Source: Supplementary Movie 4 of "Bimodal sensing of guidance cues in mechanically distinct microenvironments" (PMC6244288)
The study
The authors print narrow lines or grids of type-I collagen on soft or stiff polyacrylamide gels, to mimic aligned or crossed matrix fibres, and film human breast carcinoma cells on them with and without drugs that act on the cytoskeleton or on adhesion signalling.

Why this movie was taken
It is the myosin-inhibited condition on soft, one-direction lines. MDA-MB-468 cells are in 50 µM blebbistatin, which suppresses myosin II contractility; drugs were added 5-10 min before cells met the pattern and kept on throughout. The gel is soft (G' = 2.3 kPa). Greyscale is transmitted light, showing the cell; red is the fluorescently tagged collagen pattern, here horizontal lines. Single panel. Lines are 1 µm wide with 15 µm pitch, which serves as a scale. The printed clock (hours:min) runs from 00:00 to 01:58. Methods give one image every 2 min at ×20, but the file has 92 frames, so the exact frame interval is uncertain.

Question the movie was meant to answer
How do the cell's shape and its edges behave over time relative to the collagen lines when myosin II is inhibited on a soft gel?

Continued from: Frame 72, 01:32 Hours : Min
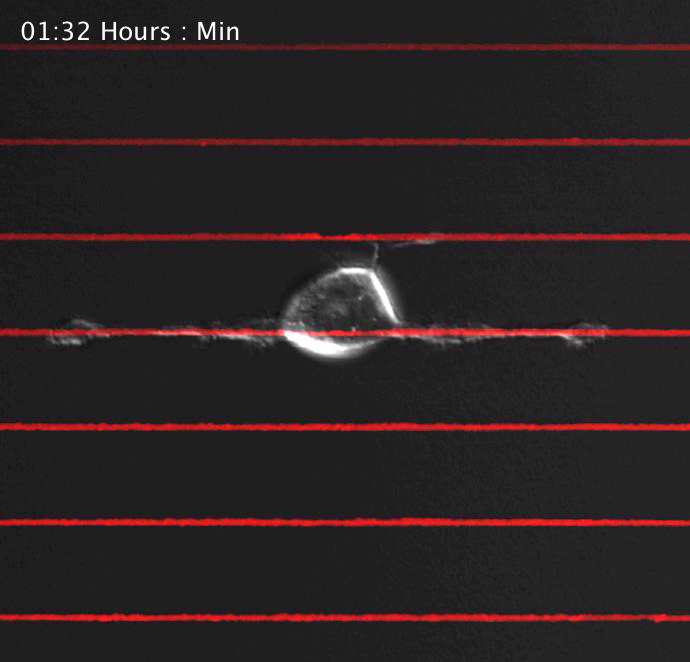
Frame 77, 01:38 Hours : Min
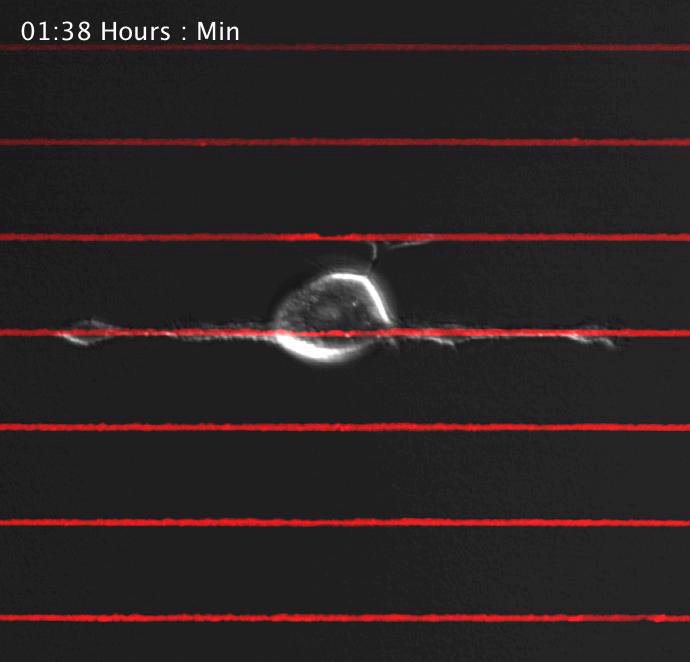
The cell is slipping further from the second strip and re-centring its body on the original collagen line. Its apex withdraws by another 1 µm, while the body shifts about 1 µm along the line, fairly steadily from 01:32, away from the side holding the last second-strip arm. That arm thins and shortens slightly. Its strand to the body now curves and the body's corner rounds off, so it probably carries little load, and "taut" no longer describes it. Cortical and membrane tension could round the cell as this anchorage fades; residual contractility is still possible.

On the original line the span stays near 89 µm because the ends offset each other: one tip gains about 2 µm, mainly at 01:36-01:37, while the other draws in by about 1-1.5 µm. This balance fits a limited membrane supply or shared tension, but does not prove it. Actin protrusion continues: a spiky tuft flares over bare gel at 01:34, then collapses to a fine spur beside the collagen, again probably for want of integrin anchorage.

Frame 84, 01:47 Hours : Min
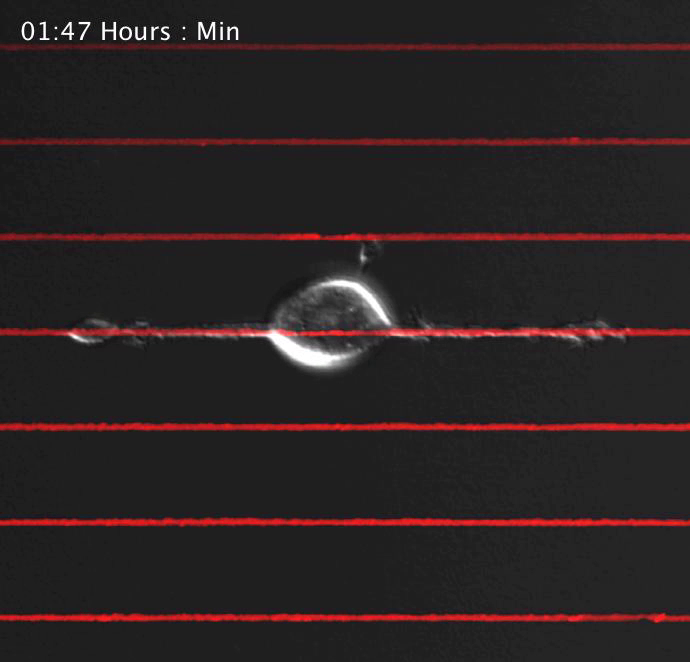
The cell has all but lost its second-strip attachment and is rounding symmetrically onto the original collagen line. The last arm on that strip shortens from about 9 µm to almost nothing, fastest between 01:41 and 01:45, and gathers into a small tuft and bright knot on the strand that still reaches the body. Its integrin contacts probably release and its membrane and actin are reeled back; membrane tension and actin disassembly could do this with myosin II suppressed, though residual contractility remains possible. The apex withdraws by about 0.9 µm, the underside bulges about 1 µm further, and the angular dome becomes a smoother spindle tapering into both arms.

On the original line the span reaches its greatest length, about 89-90 µm, because one tip gains about 2-2.5 µm by 01:41 and then stalls, while the other creeps in by only about 1-1.5 µm. The offset between ends is therefore partial, giving limited support to the idea of limited membrane or shared tension. Ruffles still flare and vanish beside the line, so protrusion turns over with little net elongation.

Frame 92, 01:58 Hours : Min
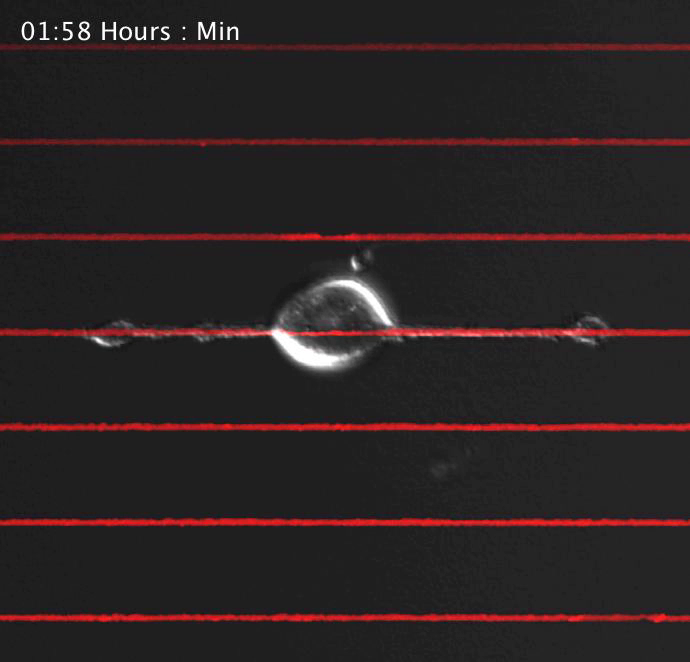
The cell has passed its maximum elongation: for the first time both arms shorten together along the original collagen line, and the span falls from about 88 to 82 µm. One tip draws in by about 3 µm mostly before 01:51, then holds; the other retreats by a similar amount more gradually, mainly after 01:49. The earlier reciprocal offset between ends therefore no longer applies, weakening the idea of a fixed shared membrane supply. Probably adhesion turnover at the tips now outpaces actin-driven advance, with membrane tension or residual contractility pulling them in. Actin still assembles: both tips keep small looped ruffles astride the line, and a new ruffle appears along one arm.

The second-strip tuft leaves the collagen and beads into two droplet-like remnants near the body, probably collapsing membrane. The body barely moves.

Across the movie, this cell aligns, elongates and partly retracts along collagen under blebbistatin, so strong myosin II contractility seems unnecessary, though residual activity is untested.

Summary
Integrin adhesion to collagen appears to select which actin-driven protrusions last, letting this MDA-MB-468 cell follow narrow lines with myosin II suppressed. The cell was already aligned at 00:00, with a ruffling front and a tapered rear. The rear slid forward and the cell compacted to about 32 µm by 00:09. From 00:13-00:16 both ends protruded along the line, and front-rear polarity faded. By 00:27 the body lay about 3 µm to one side of its line, before any foothold on the next strip. A side spike reached that strip's edge at 00:32-00:33 and fell back; a second protrusion crossed by about 00:37, held, and spread both ways along it, reaching about 31 µm by 01:06. The body moved further toward that strip, then fell back after 01:06 as one arm crumpled; this foothold was almost gone by 01:47. The original-line span plateaued near 88-90 µm from 01:20 to 01:47 and shortened to about 82-84 µm by 01:58, when the thick body again sat astride its first line. Membrane and cortical tension, or residual contractility, probably drove the withdrawals.

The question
With myosin II inhibited on soft gel, the cell changes from a compact, polarised shape to a thick body with long, thin arms on collagen. Its edges advance, stall and retract in local bouts. Ruffles repeatedly cross onto bare gel, but most collapse within minutes; lasting extension follows collagen, including a second line for a time. The frames at 00:13, 00:50, 01:20 and 01:58 show this sequence. The study's vehicle movie on soft lines offers a limited comparison: its lone cell also ruffles at both ends and lengthens from about 49 to about 80 µm, but over nearly four hours, as a smooth spindle that never takes hold of a second line. Two-ended growth is therefore not specific to myosin inhibition; the domed body, faster elongation and side foothold may be, though one cell per condition cannot show it. In other cells, alignment to fibres also persists under myosin II inhibition, with protrusions guided individually and adhesions shorter-lived (PMC5662575). Residual myosin activity, actin and adhesions are not reported here.

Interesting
1. The two arms grew at different times, then partly offset each other at 01:32-01:47, one gaining as the other drew in, before both shortened. Limited membrane or shared tension might couple them, but the final joint shortening weakens this; confidence is low. Membrane-tension probes and local arm cutting could test it.

2. One second-strip arm withdrew and came off the collagen (01:12-01:16) before the body recoiled fastest (01:17-01:20), and its last remnant vanished during that recoil. Adhesion failure may therefore release stored tension, although the body's pull could also have stripped the arm; confidence is moderate. Imaging paxillin with an actin marker while severing one arm would test it, and a ROCK inhibitor added to blebbistatin would probe residual contractility.

3. The second collagen strip shows no sideways or lengthwise displacement above about 0.1 µm while the cell bridges to it and afterwards, although the gel is soft. Traction on that strip is therefore probably small; confidence is moderate, because bridging forces may be spread along the strip and there is no calibrated force readout. Bead-based traction microscopy with and without blebbistatin, using non-inactivating light, would measure it.

